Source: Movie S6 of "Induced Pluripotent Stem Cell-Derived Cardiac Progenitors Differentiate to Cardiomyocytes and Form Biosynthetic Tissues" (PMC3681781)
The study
The authors reprogram mouse embryonic fibroblasts into iPS cells carrying two constructs: an Nkx2-5 enhancer driving puromycin resistance, to select cardiac progenitors, and a Myh6 promoter driving red fluorescent protein (RFP), to mark cardiomyocytes. They study the selected cells in flat cultures and in 3D gels.

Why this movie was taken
It is one of four movies (S3 to S6) of live cells in a fibrin/Matrigel hydrogel inside a silicone (PDMS) mold with hexagonal posts, each about 800 µm long and 200 µm wide. One panel, red on black; the red is most likely the Myh6-RFP signal, though the caption does not name the channel. The dark ovals are most likely the pores around the mold posts. No treatment or electrical stimulation is mentioned for this movie. Culture day, frame interval and scale bar are not given; playback may not be real time.

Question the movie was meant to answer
What do the red-labelled cells and the surrounding gel do over time, does anything move, and if so where, how regularly and how uniformly across the field?

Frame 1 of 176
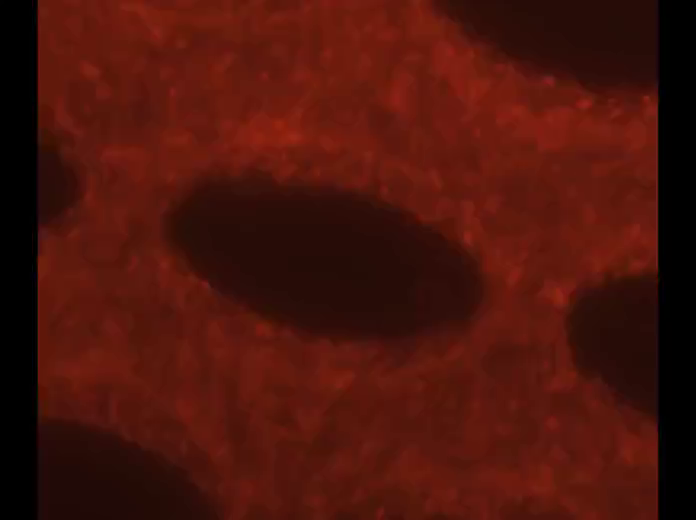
This is a sheet of engineered heart tissue: cardiac progenitors selected through the Nkx2-5 enhancer, embedded in fibrin/Matrigel and cast around silicone posts, which most likely occupy the pores. The signal is probably Myh6-RFP, which marks cells that have switched on the α-myosin heavy chain promoter and so entered the cardiomyocyte program. It does not show that they have assembled working sarcomeres.

In cardiomyocytes generally, an action potential admits calcium, the sarcoplasmic reticulum releases more, and myosin pulls on actin. Gap junctions can pass the excitation between neighbours, while adhesions transmit the force to the matrix. With no stimulation mentioned, any beating here would have to be spontaneous. The movie tests whether these cells contract, how regularly, and whether they are coupled well enough to move the gel as one.

At this moment reporter-positive tissue fills the bundles between pores almost continuously, with brighter spots that are probably cells or clusters expressing more RFP, or lying nearer focus. The pores have smooth, rounded margins rather than hexagonal corners, which suggests the cells have compacted the gel and hold it under tension, although casting alone could contribute. One frame cannot tell relaxed from contracted tissue, so this is only the reference for later displacement.

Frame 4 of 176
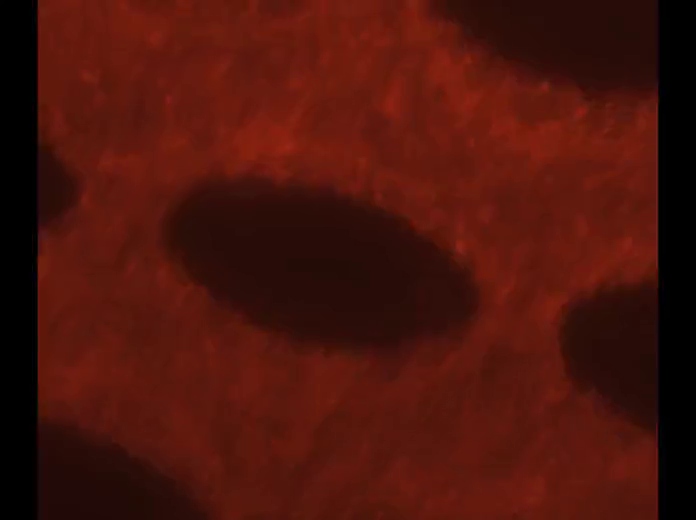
The tissue has moved as a connected sheet, probably because cardiomyocytes somewhere in the network have begun to shorten and are pulling the gel with them. Within three frames, RFP-bright cells along the pore margins and inside the bundles shift in nearly the same direction, obliquely across the long axis of the central pore, and the pore margins travel with them. A shared direction is what one would expect if adhesions and fibrin carry force between bundles, so even passive regions would be dragged along.

Stage movement could also shift everything together, but it would do so equally. Here the cells between the central pore and its neighbours on one side move farther than those near the opposite upper corner, and the central pore broadens slightly, which favours real strain. Some bright cells also blur, perhaps from speed or out-of-plane motion. Recoil to the starting positions, and its repetition, would be needed to call this a beat; neither a pacemaker site nor synchronous firing can be read yet.

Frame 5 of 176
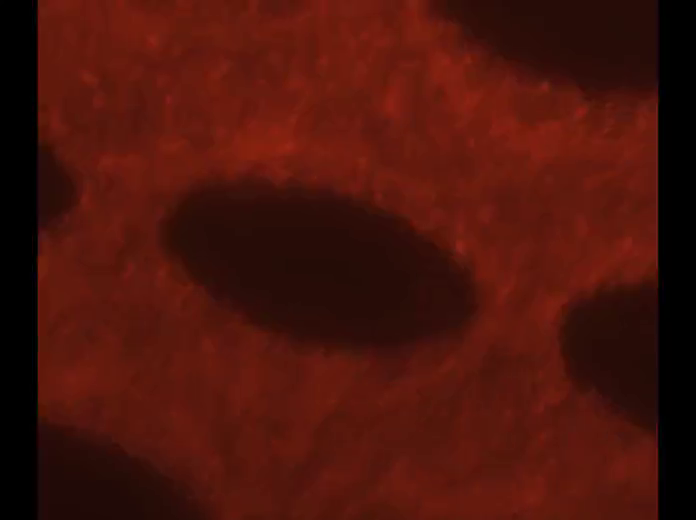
The tissue has not visibly moved on since frame 4. It is still caught partway through the same pull, probably with cardiomyocytes shortening, and the central pore keeps the size and tilt it had one frame ago. The cells by the upper pore and the neighbour on that side hold their places exactly.

RFP-bright cells around the other end of the central pore do shift slightly, and several look sharper. The rest of the sheet is completely unchanged, as it was across frames 1 to 3, so this is most likely the same camera image shown again while video compression fills in detail. The small local shift should therefore not be read as a mismatch in force, a softer patch of gel or a travelling wave.

For the same reason, the stillness says nothing about whether the muscle is holding its force. Direction of movement and recoil can only be judged from the next distinct image.

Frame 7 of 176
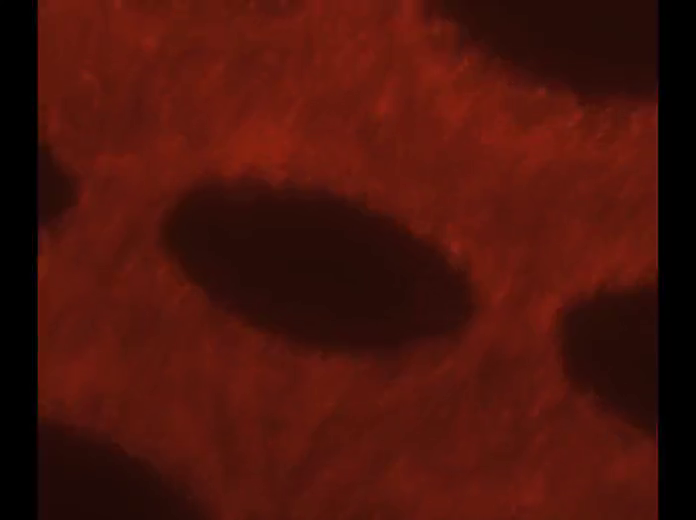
Different parts of the sheet are now at different stages of the pull. The bundle beside the upper pore has moved a further 20 to 25 µm obliquely toward the central pore (taking the post length as 800 µm), and the pore margin goes with it. Over the same step the tissue below the central pore has stopped and slipped back by a few micrometres. A bright cell on the central pore's facing flank slides mainly along the pore's length. Stage movement would carry everything equally, so it cannot explain opposite directions.

The probable reading is that cardiomyocytes acting on the lower tissue have passed their peak while those acting on the upper bundle are still pulling, with fibrin carrying force between them. The peak itself may lie unseen between two camera images. The difference in timing could come from conduction, from muscle that shortens more slowly, or from mechanical lag through a compliant gel.

Many cells smear obliquely, roughly along this motion, so the streaks may be movement blur rather than aligned myofibres. A full return is still needed to call this a beat.

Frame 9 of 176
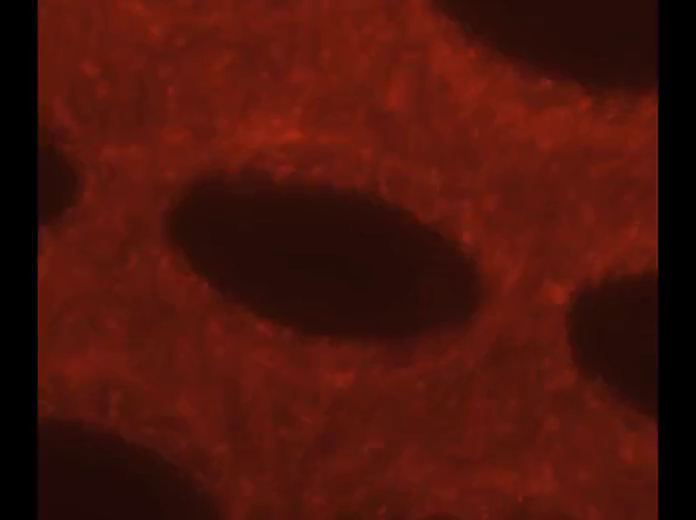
The whole sheet has now reversed direction and returned almost to its frame 1 position, the back-and-forth movement expected of a beat. RFP-bright cells along the upper pore, which had just moved toward the central pore, shift back away from it by some 45 µm, and cells around the neighbouring pores move the same general way, so the fibrin still carries force across the whole network. The strain is uneven: the central pore's lower margin travels farther than its upper one, and the pore narrows and lengthens, opposite to its earlier broadening.

Probably cardiomyocytes are relaxing and the stretched gel is recoiling, but a second contraction pulling from the other side would look similar. The tissue below the central pore had already begun to slip back at frame 7 and now completes its return, which favours relaxation. The oblique streaks have resolved into discrete cells, which supports motion blur over aligned myofibres.

The reversal falls within one step because frames 7 and 8 most likely show the same camera image, so its speed cannot be read. Rhythm still needs another cycle.

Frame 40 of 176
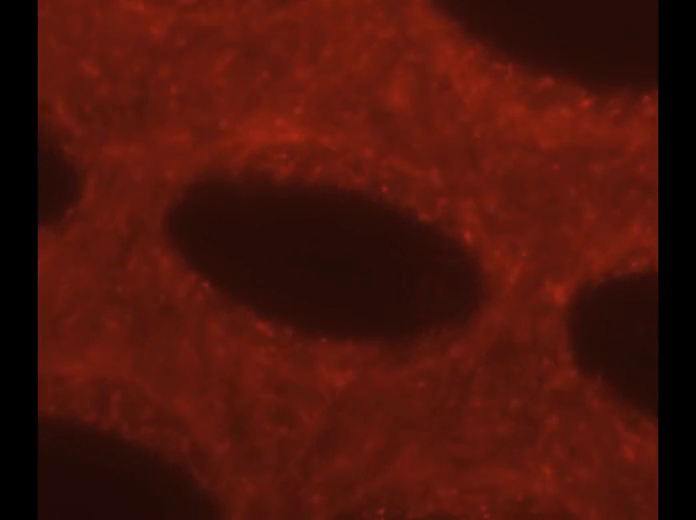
The sheet beats and recovers: the probable cardiomyocytes shorten, drag the fibrin, then relax until the elastic gel returns to a common resting position. Four more contractions occur between frames 9 and 40, and afterwards RFP-bright cells lie within about 5 µm of where they were at frame 1. That repeated return looks like spontaneous beating rather than gel compaction or creep, and makes frame 9's reversal most likely relaxation.

The cells move roughly 45 to 75 µm at the strongest pulls, least in the upper tissue by one end of the central pore and most below that pore. The central pore shortens by about 2% and broadens by about 5%, which means real strain.

The regional delay seen at frame 7 recurs. Between frames 28 and 30 the bundle beside the upper pore moves more than 25 µm further, while the lower tissue hardly moves. A repeat in a second beat suggests that the upper bundle regularly reaches its peak later, through conduction, slower muscle or mechanical lag. In cardiomyocytes generally, calcium pumping back into the sarcoplasmic reticulum ends shortening; calcium is not imaged here. Each beat is caught in only three or four distinct images, so apparent holds are not sustained contraction.

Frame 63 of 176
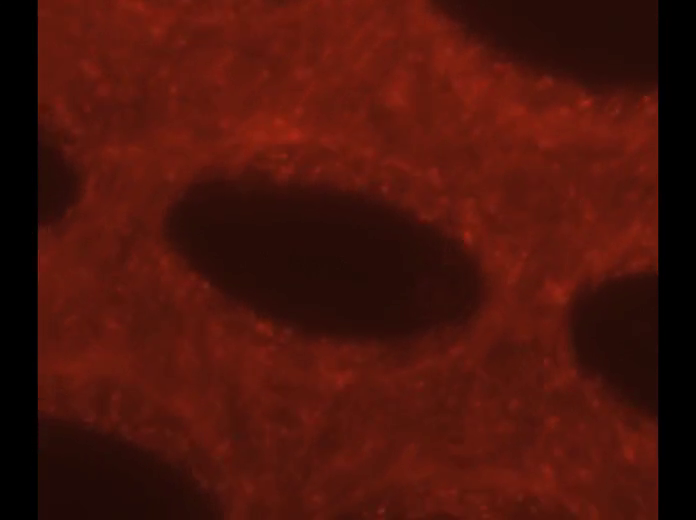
The tissue is still beating from the same resting state, so repeated contraction has not visibly remodelled the gel. After three more contractions, pore margins and recognisable RFP-bright cells lie almost exactly where they did at frame 40. The fibrin/Matrigel and passive cell structures probably act as the elastic load, storing work as the cardiomyocytes shorten and returning it when they relax. The posts seem to store little: in bright-field Movie S5, which shows these same pores, the central post stays still while tissue moves past it by tens of micrometres, touching it only near the ends.

The latest beats repeat the earlier strain pattern: cells around all the pores shift obliquely together, while the central pore shortens and broadens before recovering. The same pattern would be expected if the same muscle-rich regions pull against the same anchors on each beat, probably under shared excitation, although passive drag could carry quieter regions along.

The rhythm is steady so far. Each camera image is shown for two or three frames, and counted in distinct images the beats come every 3.7 images with little scatter. Beats look different from one another mainly because the images catch different moments of the same cycle.

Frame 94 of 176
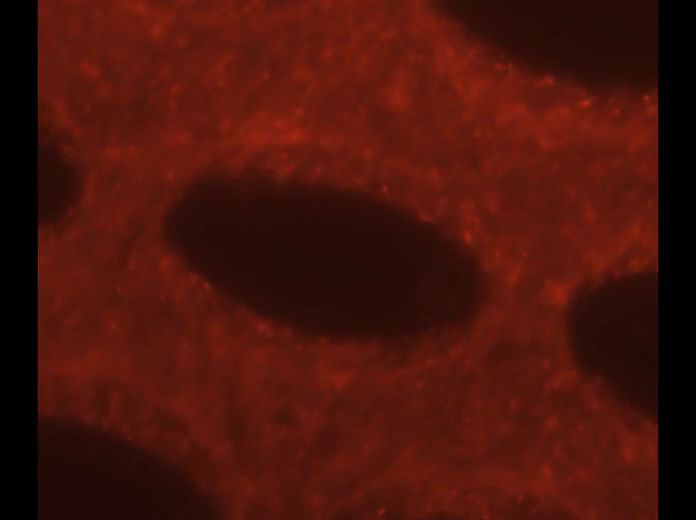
The tissue keeps beating from the same relaxed length, although the video hides part of this interval. From frame 63 to 75 the sheet is completely still at rest. It then reappears late in relaxation, with no pull having been shown. A contraction must have come between, so the stillness is most likely frozen video rather than a pacemaker pause. The later beats also stay in step with the earlier rhythm, as if about 1.9 beat cycles had passed, which would hide two contractions.

Two contractions are then visible, as large as before, so the probable cardiomyocytes have not tired and the fibrin is neither stretched nor more compacted. In the latest, a small, smeared displacement comes first, then the large oblique pull, then a partial return before the cells settle sharply. These are successive moments of one beat, showing gradual build-up and relaxation. Tissue at one end of the central pore again travels farther than at the other, so the pore shortens and broadens. That repeat favours a stable layout of muscle and anchors, probably with coupled excitation.

The reporter shows no clear flash with the beat, as expected if it marks Myh6 expression rather than calcium, so conduction remains untested.

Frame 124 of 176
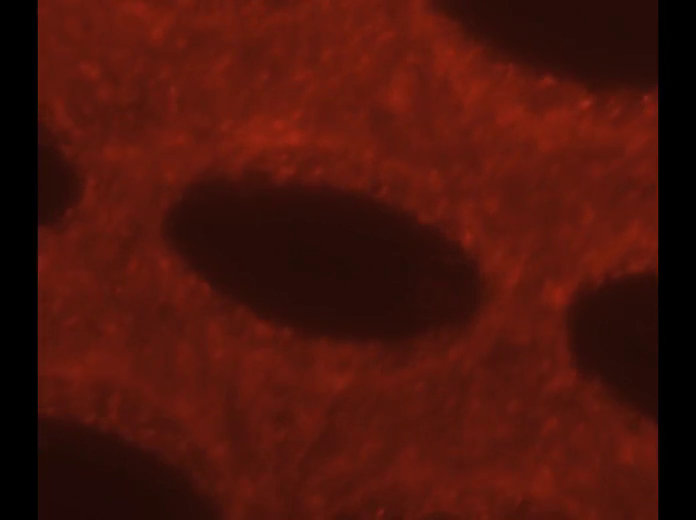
The tissue is still beating from the same rest length, so the muscle and fibrin remain in elastic balance after four more contractions. The pore margins and recognisable RFP-bright cells are almost where they were at frame 94. They look softer because a beat has only just ended.

In the latest beat, cells at the upper pore's margin, along the facing flank of the central pore and at that pore's opposite margin all move the same oblique way by nearly the same distance, about 60 to 65 µm at frame 120. The bundle between the two pores is therefore mostly carried along, with little change in its own length. The clearest shortening in view lies elsewhere: tissue above the central pore's less mobile end shortens by about 3 to 4% at the peak of these beats. Cardiomyocytes there probably contract actively, while the upper bundle is passive or contracts against an equal pull.

That strain is too small to carry the whole field so far, so much of the pull probably comes from beyond the view. The beats keep a steady spacing, but each is caught in only three or four images, too few to compare contraction and relaxation speeds within one beat.

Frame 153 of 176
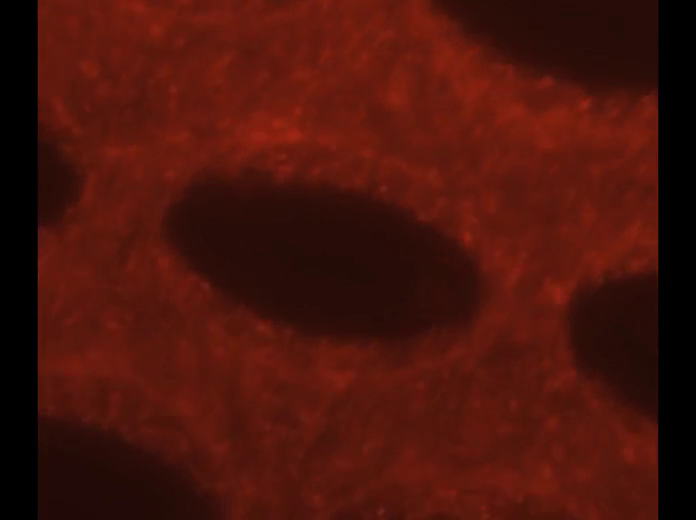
The sheet is still beating from the same rest length, with no visible loss of reporter-positive cells or lasting stretch of the fibrin. Three contractions are visible since frame 124. As the sheet recovers from the latest, the pore margins and individual RFP-bright cells lie almost where they did at frame 124.

From frame 133 to 139 the tissue stands motionless although displaced partway into a pull. When motion returns it is at nearly the same stage of a pull, just over one beat later if the rhythm continued. Muscle stopping partway up and then resuming in step is unlikely, so this is most likely frozen video hiding one contraction.

The latest beat shows the regional delay again. By frame 149 the central pore's lower margin has moved farther than the upper pore's margin. By frame 151 the upper margin and the central pore's flank have gone about 15 µm further, while the lower margin has turned slightly back. The upper bundle therefore reaches its peak after the lower tissue, by roughly a twentieth of a beat. Conduction, slower shortening or mechanical lag could each produce this, and motion alone cannot choose between them.

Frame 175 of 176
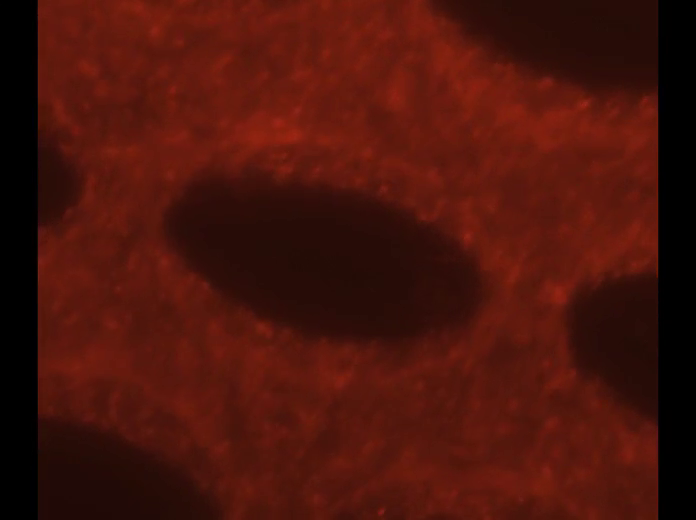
The sheet ends near the relaxed length it had at frame 153, after two more full contractions, near frames 157 and 165, so the fibrin again shows no lasting stretch or compaction. Both match earlier beats in size and spacing, and total reporter signal has hardly changed, so neither fatigue nor cell loss is visible.

From frame 167 to 174 the RFP-bright cells stay still and smeared, about 9 µm short of rest. They then take one small step back toward the upper pore, in the direction of earlier recoil. Taken literally, this would be muscle holding residual tension for a whole beat length before letting go. In other beats the tissue leaves this position without pausing, so the hold is most likely frozen video. The last image then belongs to the end of another beat's relaxation, which implies one contraction went unseen. The stillness gives no evidence for slow calcium removal, and calcium is not imaged.

Overall, the movie supports repeated, very regular and mechanically connected beating, with a small regional delay and uneven strain. It does not prove electrical synchrony, because passive drag can move quiet tissue with its neighbours.

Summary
Cardiac progenitors selected through the Nkx2-5 enhancer have formed a connected, force-bearing sheet. Its signal is probably Myh6-RFP, marking entry into the cardiomyocyte program rather than contraction. Nineteen contractions are visible: eight in frames 4–62, seven in frames 80–129 and four in frames 140–167. Each camera image is held for two or three frames, so a beat of about 7.7 frames is caught in only three or four distinct images.

At each strong beat, cells and pore margins move obliquely together by roughly 45–75 µm (scaled to an 800 µm post), and the central pore becomes about 2% shorter and 5% broader. Frames 1, 40, 63, 94, 124, 153 and 175 all lie close to one resting position. Probably, cardiomyocytes shorten under spontaneous excitation, cell–matrix adhesions and fibrin spread the pull, and the gel recoils on relaxation. No lasting compaction, stretch or fatigue is visible. Calcium and voltage were not imaged.

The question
Largely answered. The RFP-positive tissue and its gel move together in repeated, reversible contractions. The rhythm is very regular: 3.68–3.69 distinct images per beat in all three runs. Three still stretches (63–75, 133–139, 167–174) are most likely frozen video: two hold the tissue partway through a beat, and after each the beat stage fits an unbroken rhythm, with about four contractions hidden. Bright-field Movie S5 shows the same pores beating with no such long holds. No rate in seconds can be given. Every region moves in a shared direction, but not equally or quite simultaneously: tissue below the central pore travels farthest, and the bundle beside the upper pore peaks about a twentieth of a beat later. Passive dragging remains possible, so electrical synchrony is unproven.

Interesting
1. The later peak of the upper bundle recurs across beats (frames 7, 30, 151). Slow conduction, slower muscle or mechanical lag could cause it. High confidence in the delay, low in the cause; map voltage or calcium together with displacement at a higher frame rate.

2. In Movie S5 the central post does not move visibly, and clear gaps separate its flanks from tissue, which meets it mainly near the ends. In this movie the pore's lower margin swings outward and its upper margin inward, so the sheet slides about a rigid post rather than bending it. The lower-magnification Movie S4 shows one shared direction over more pores, so the net pull probably comes from outside the view. High confidence in the motion, moderate in the source; image the whole patch and its edges.

3. Reporter-positive tissue is nearly continuous, yet tissue above the central pore's less mobile end shortens by about 3–4% while the upper bundle changes little. Myh6 expression may therefore not predict local shortening, because sarcomere maturity, alignment, stiffness or anchorage differ. Moderate confidence in the strain difference, low in the reason; combine calcium and strain maps with α-actinin and connexin-43 staining.

